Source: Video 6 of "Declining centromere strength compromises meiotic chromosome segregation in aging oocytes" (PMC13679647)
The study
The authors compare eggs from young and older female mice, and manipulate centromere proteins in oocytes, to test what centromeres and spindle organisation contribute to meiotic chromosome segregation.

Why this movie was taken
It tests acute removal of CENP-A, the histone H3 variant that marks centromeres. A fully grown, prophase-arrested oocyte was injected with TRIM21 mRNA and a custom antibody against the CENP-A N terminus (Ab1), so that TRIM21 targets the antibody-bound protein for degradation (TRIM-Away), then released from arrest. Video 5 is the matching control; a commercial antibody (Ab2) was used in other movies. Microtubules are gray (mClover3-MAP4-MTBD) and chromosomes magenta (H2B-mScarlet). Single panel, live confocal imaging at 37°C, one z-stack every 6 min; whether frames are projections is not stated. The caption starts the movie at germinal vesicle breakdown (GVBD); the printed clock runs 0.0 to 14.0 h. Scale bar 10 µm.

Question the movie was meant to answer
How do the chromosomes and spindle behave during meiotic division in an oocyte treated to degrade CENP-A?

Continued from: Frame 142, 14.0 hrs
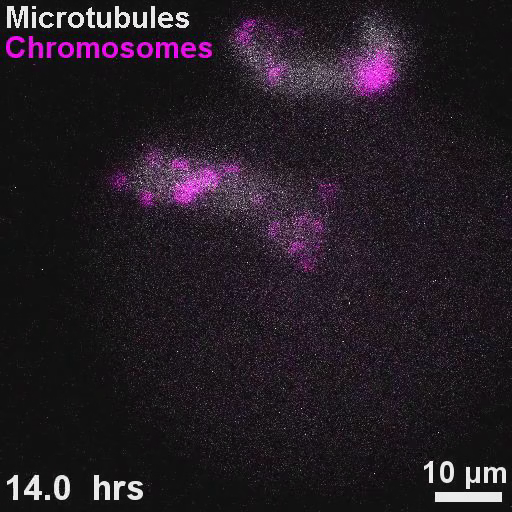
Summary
A mouse oocyte builds its spindle without centrioles; kinetochores, normally founded on CENP-A chromatin, attach chromosomes to it. In this TRIM-Away-treated oocyte, the nucleus breaks down by about 0.8 h and bivalents spread over a microtubule ball. The microtubule mass elongates from about 2.6 h, yet bivalents stay scattered until a loose belt forms near 5.0 h. Anaphase I probably starts at 6.1 h without a flat metaphase plate. The sets reach about 27 µm apart by 6.5 h while the spindle moves to the cortex. Probable polar body extrusion follows, with the microtubule neck breaking by 7.3 h and a small H2B remnant left near the division plane. A meiosis II spindle forms by about 7.6 h and persists, but it is long, about 26 to 34 µm, and its chromosomes keep redistributing between equator and poles until 14.0 h. No second division is visible, consistent with normal cytostatic arrest. Unstable kinetochore attachments or prematurely separated chromatids could explain the scatter; H2B cannot distinguish them.

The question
The movie answers the descriptive question. The treated oocyte assembles bipolar spindles in both divisions and separates its chromosomes in bulk, but aligns them poorly. Loose congression appears at 5.0 to 6.0 h, uneven anaphase at 6.1 to 6.5 h, and the closing neck at 7.1 h. The 10.3 h frame shows a partial equatorial group with chromosomes at both poles, and the 14.0 h frame shows lopsided, unaligned groups. The matching control (Video 5) has an equatorial column by 3.5 h, a compact plate before anaphase at 7.6 h, and a lasting meiosis II plate on a spindle of about 16 to 19 µm. An oocyte treated with the second antibody (Video 4) also scatters its chromosomes in both divisions and has a long meiosis II spindle, about 22 to 30 µm, which makes an off-target effect of one antibody less likely. Segregation accuracy is unknown because chromosomes cannot be counted reliably. The comparison favours an effect of the treatment, but these are single oocytes with no CENP-A signal, so the size and directness of the effect remain open.

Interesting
1. The oocyte enters anaphase I at 6.1 h without a flat plate. Either the checkpoint tolerated misalignment, as in other mouse oocytes [PMC3898714], or weakened kinetochores signalled poorly. The matching control divides later, at 7.6 h, but the oocyte treated with the second antibody divides at about 8.6 h, later than its own control, so early anaphase is not a consistent effect. I am confident of the missing plate, but not of the cause. Imaging MAD2 and cyclin B1, and testing arrest in nocodazole, would help.

2. Alignment is worse and longer-lasting in meiosis II, on a spindle about one and a half times as long as in controls or longer. Sister kinetochores may have less attachment reserve, or damage in meiosis I may have released single chromatids; either would leave less inward tension to limit spindle sliding. The spindle tends to be longest when fewest chromosomes sit centrally, though tilt affects both. The scatter and length are clear; individual pole switching is uncertain. Kinetochore tracking, chromosome spreads and cold-stable microtubule assays could separate these.

3. A small H2B remnant stays near the division plane from about 6.7 to 7.9 h, first beside the neck and then between egg and polar body. It could be a lagging chromosome, a single chromatid or a bridge remnant. I am moderately sure it is chromatin; no comparable isolated spot was evident in the sampled frames of the matching control. The polar body's bright chromatin mass and bent microtubule arms, by contrast, also appear in that control, so they are probably normal for this stage. Centromere labels, and counts in egg and polar body, would test whether the remnant marks a segregation error.

